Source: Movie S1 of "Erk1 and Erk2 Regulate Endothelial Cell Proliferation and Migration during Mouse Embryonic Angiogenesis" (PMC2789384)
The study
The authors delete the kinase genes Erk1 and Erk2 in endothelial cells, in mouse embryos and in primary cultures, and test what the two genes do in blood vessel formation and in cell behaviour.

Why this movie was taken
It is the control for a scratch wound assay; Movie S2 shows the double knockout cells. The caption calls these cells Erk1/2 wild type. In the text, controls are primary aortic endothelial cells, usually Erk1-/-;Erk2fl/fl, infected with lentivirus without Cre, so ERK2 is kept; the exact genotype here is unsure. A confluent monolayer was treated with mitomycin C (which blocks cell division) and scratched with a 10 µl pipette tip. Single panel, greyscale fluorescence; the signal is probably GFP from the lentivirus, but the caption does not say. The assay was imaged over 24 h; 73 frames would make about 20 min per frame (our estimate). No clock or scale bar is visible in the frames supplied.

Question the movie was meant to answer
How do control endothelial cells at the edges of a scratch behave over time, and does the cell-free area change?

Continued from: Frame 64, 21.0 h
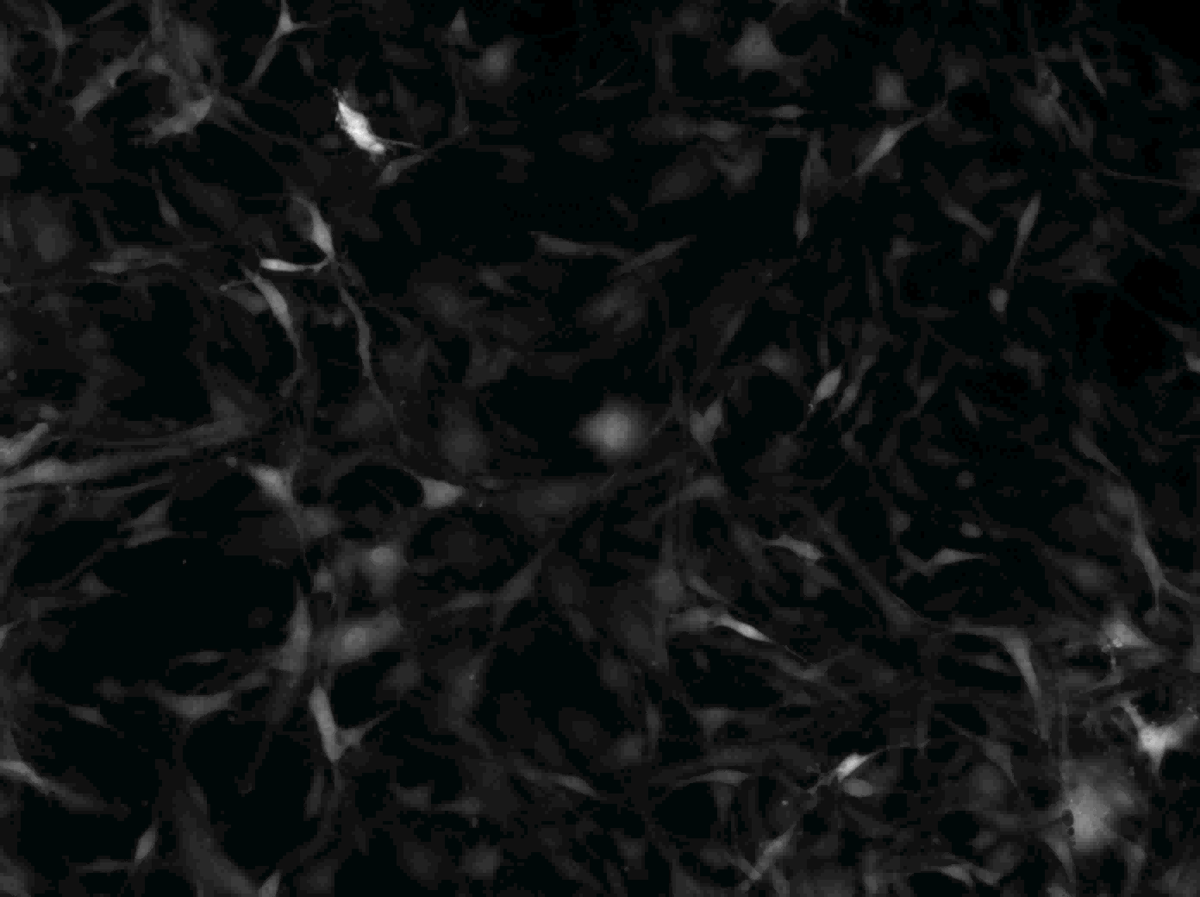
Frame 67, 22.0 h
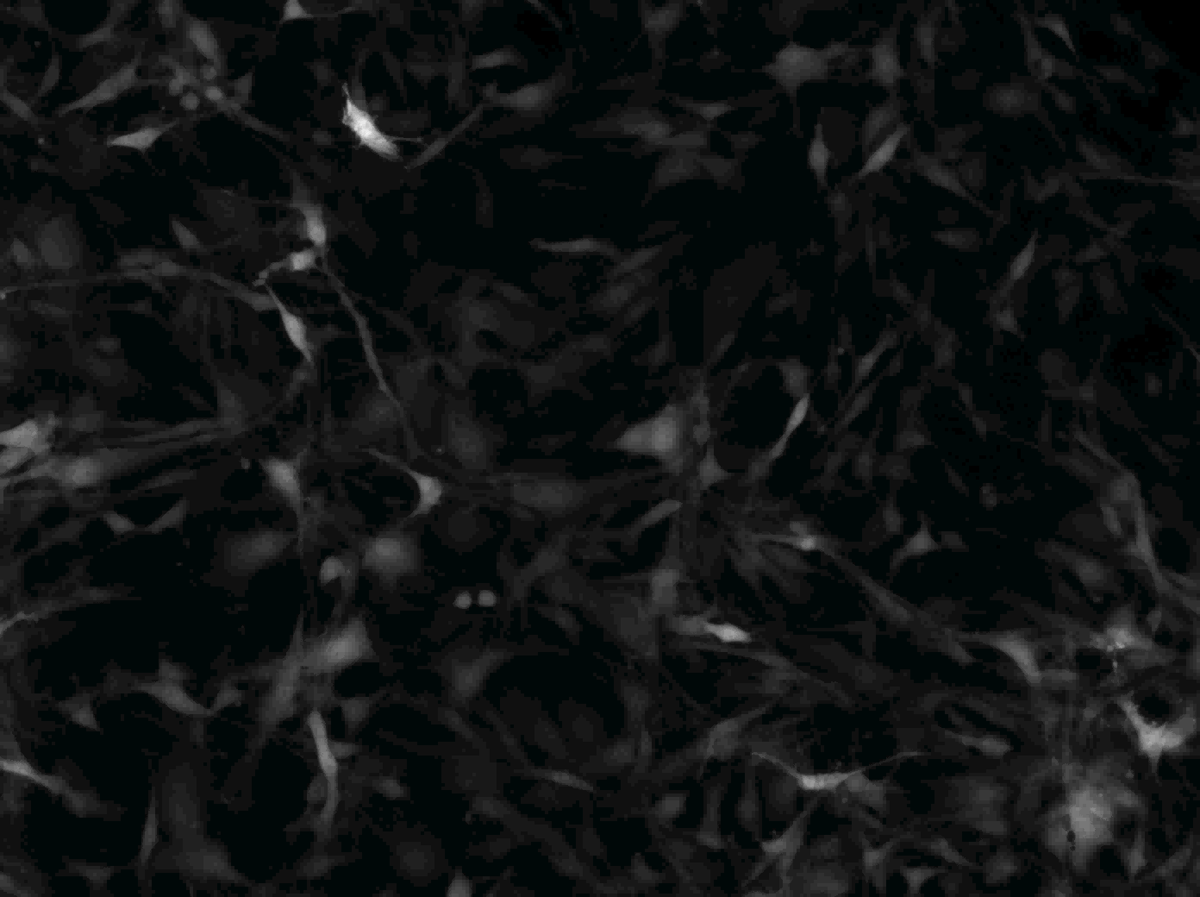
A cell in the repopulated wound now divides, with a traceable parent. It is a dim, elongated cell at 21.3 h, contracts to a compact oval by 21.7 h, and is two equal round bodies by 22.0 h. Mitotic rounding followed by cytokinesis fits better than fragmentation, though respreading is not yet seen. Mitomycin C therefore still fails to block every division this late. Small round bodies also appear in the sheet near the upper edge of the view, but I cannot trace their parents.

The large cell from the death site answers my earlier question: it regains a point by 21.7 h, then shifts toward the opposite side as one tapered body. This favours recoil and renewed migration over division or detachment. The smaller cell draws in its forward point, leaving a crescent around a bare space, probably held by actomyosin tension. The spindle's process again approaches it, but contact is unclear. Elsewhere, a bright spindle shortens at 21.3 h, then re-elongates. The lower bare area is now breaking up into smaller gaps as broad, dim cells spread into it; signal covers about half of it, against about two-thirds of the original sheets.

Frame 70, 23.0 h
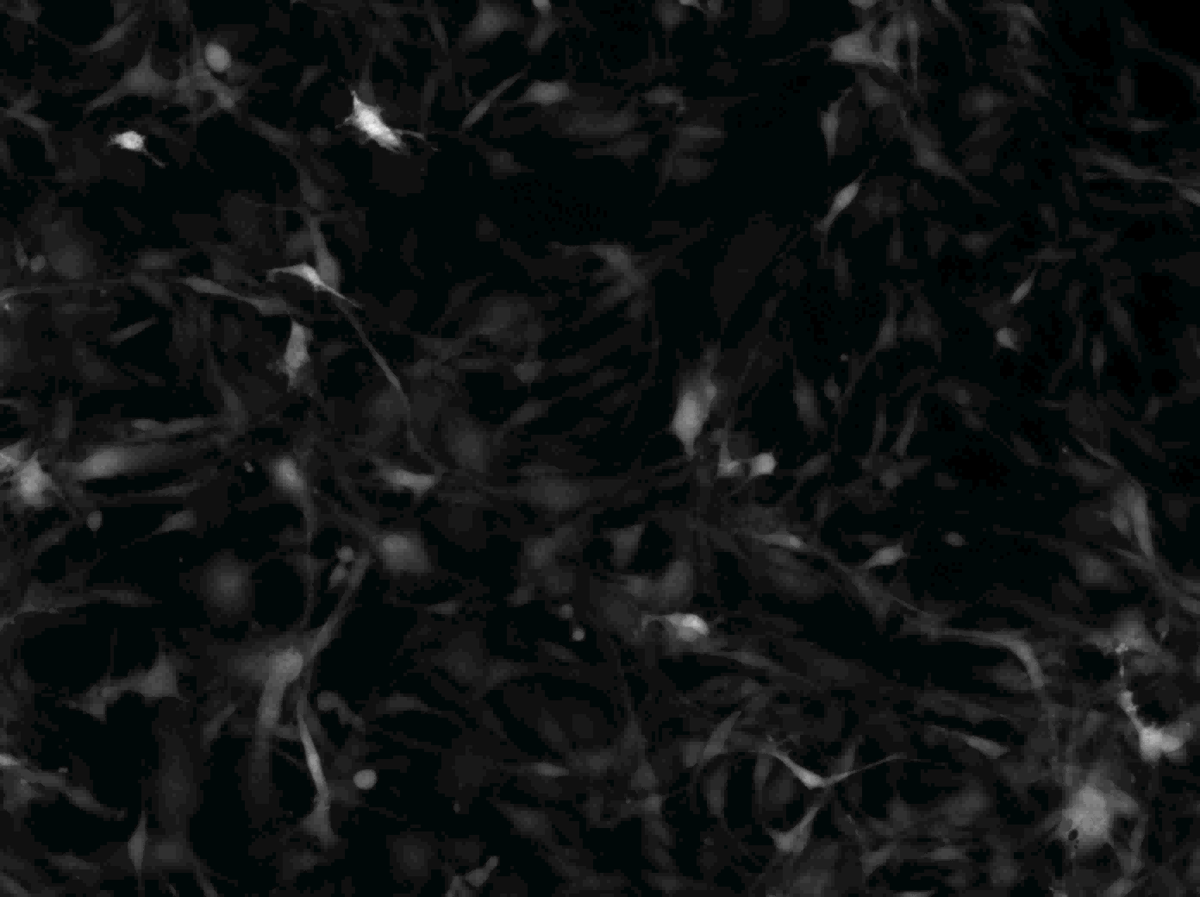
Division is now frequent inside the repopulated wound, and its daughters are spreading. The two round daughters from 22.0 h dim and move apart by 22.3 h, then flatten into thin, low bodies by 22.7 h, completing the respreading I was waiting for. Nearer the sheet, a round cell at 22.3 h is a pair by 22.7 h and flattens by 23.0 h. An oval cell with a curved tail gives two small bodies at 22.3 h, and another gives a pair at 23.0 h; both are probable divisions, though their daughters stay small and fragmentation remains possible. Proliferation is therefore adding cells late as well as early, although most of the gap was crossed before this.

The large cell from the death site draws in its sideways point by 22.7 h and turns lengthwise along the wound. The smaller cell's crescent flattens, probably as one anchor releases. Beyond the large cell, a bright spindle contracts almost round beside a neighbour; mitosis or temporary loosening could explain this.

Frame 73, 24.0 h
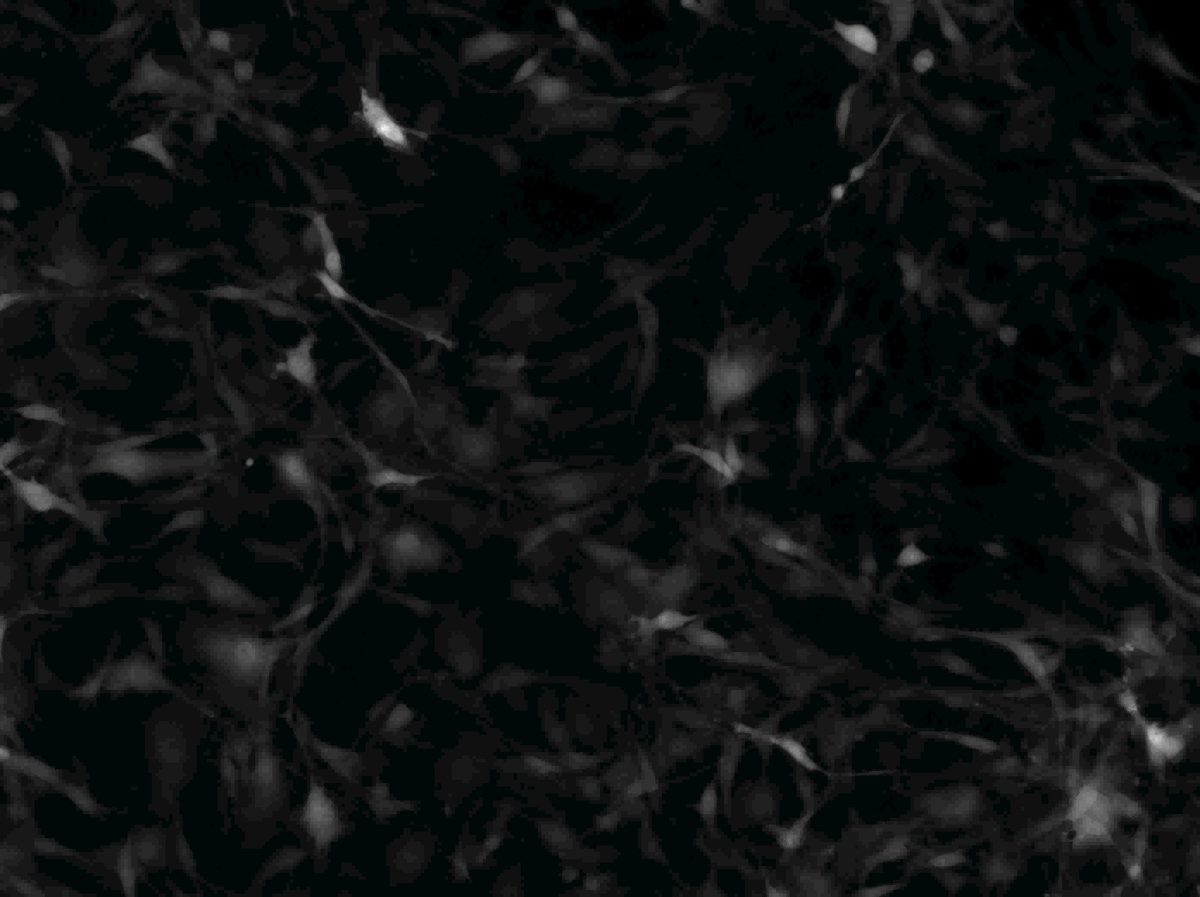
Division continues to the end of the recording. In the repopulated upper wound, a spindle-shaped cell rounds up by 23.3 h and is two bodies by 23.7 h. By 24.0 h they have moved apart along a line, with a long process beyond them. Mitotic rounding, cytokinesis and early respreading explain this well. In the original sheet across the wound, another cell that was round at 23.0 h becomes a pair by 23.3 h, and the two bodies move apart by 24.0 h. Of the two small pairs seen earlier in the repopulated wound, the one from 23.0 h flattens into two dim bodies by 23.3 h, which supports division; the other fades from view and remains only probable.

Not every compact cell is mitotic: bright ones that had contracted beside neighbours extend processes again without clear daughters, favouring temporary loosening. A broad cell above them loses its tapered end and spreads into a dim fan.

By 24 h, these control cells have crossed most of the original gap, mainly by individual migration, with leaky proliferation adding cells. Signal-poor patches persist, so coverage is uneven, although dim cells could lie there. ERK's contribution needs the knockout comparison.

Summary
Confluent aortic endothelial cells hold one another in place through junctions and matrix adhesions; a scratch frees one side, and the margin cells crawl into the space. At 0.0 h two ragged margins face a broad gap almost free of signal. By 1.7 h margin cells extend processes or fan-like fronts, probably actin-driven lamellipodia, and by 3.0 h whole bodies are following. They advance singly, through cycles of extension, contraction and rear release. The populations nearly meet at 8.3 h and mix centrally by 11.3 h.

From about 13 h, cells turn on local contacts, and bulk advance gives way to patchy infilling, which continues to the end: signal covers the former gap about 0.57 times as densely as the flanking sheets at 13 h and 0.83 times at 24 h. One bright cell, compact since the scratch, fragments at 14.0 h, probably by apoptosis. Divisions occur despite mitomycin C, about twenty round-to-pair sequences spread from 4.3 h to 23.7 h. By 24.0 h cells occupy most of the wound, including much of the long-open lower area, but coverage remains uneven.

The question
The movie answers this clearly in qualitative terms. Control edge cells polarise and invade individually from both sides, and the cell-free area shrinks greatly: compare 0.0 h with 5.7 h (narrower gap), 11.3 h (populations mixed), and 15.3 and 24.0 h (mostly repopulated, with scattered gaps). Traceable cells show that the advance is real, and it continues from 4.3 to 8.3 h with no gain in brightness; brightening before 3 h and after 14 h exaggerates it.

It answers only partly how far closure goes and why. Dim cells may be missed, there is no scale bar, and divisions mean migration is not the sole source of cells. Mitomycin C can itself slow migration, as in dermal fibroblasts (PMC7529912). In Movie S2 the double knockout cells barely move over the same number of frames and the gap stays wide open, which fits a need for ERK1/2 in this response. Those cells look larger and sparser, however, and each condition is a single wound, so replicates at matched density are needed.

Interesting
1. Cells divide throughout despite mitomycin C. I am confident for sequences with rounding, two bodies and respreading (4.7–5.7 h, 7.7–9.7 h, 21.3–22.7 h), less so for small pairs. Incomplete block or cells already past S phase could explain early divisions; late ones point more to incomplete block. EdU pulses, phospho-histone H3 staining and a dose series would tell.

2. Cells migrate as separate spindles with long processes, not as a cohesive sheet. I am confident of the behaviour, not its cause: weak junctions, endothelial-to-mesenchymal transition or contaminating mural cells are possible. Staining VE-cadherin, CD31 and α-smooth muscle actin, with live junction imaging, would distinguish them.

3. The lower bare area lags beside an arched cell: signal covers under a tenth of it at 13 h, about a fifth at 15.3 h and half by 22 h. Tension along its edge, damaged matrix or few nearby invaders could delay filling; I am moderately sure of the delay, given undetected dim cells. A membrane dye, matrix staining, and laser cutting or myosin inhibition would test this.

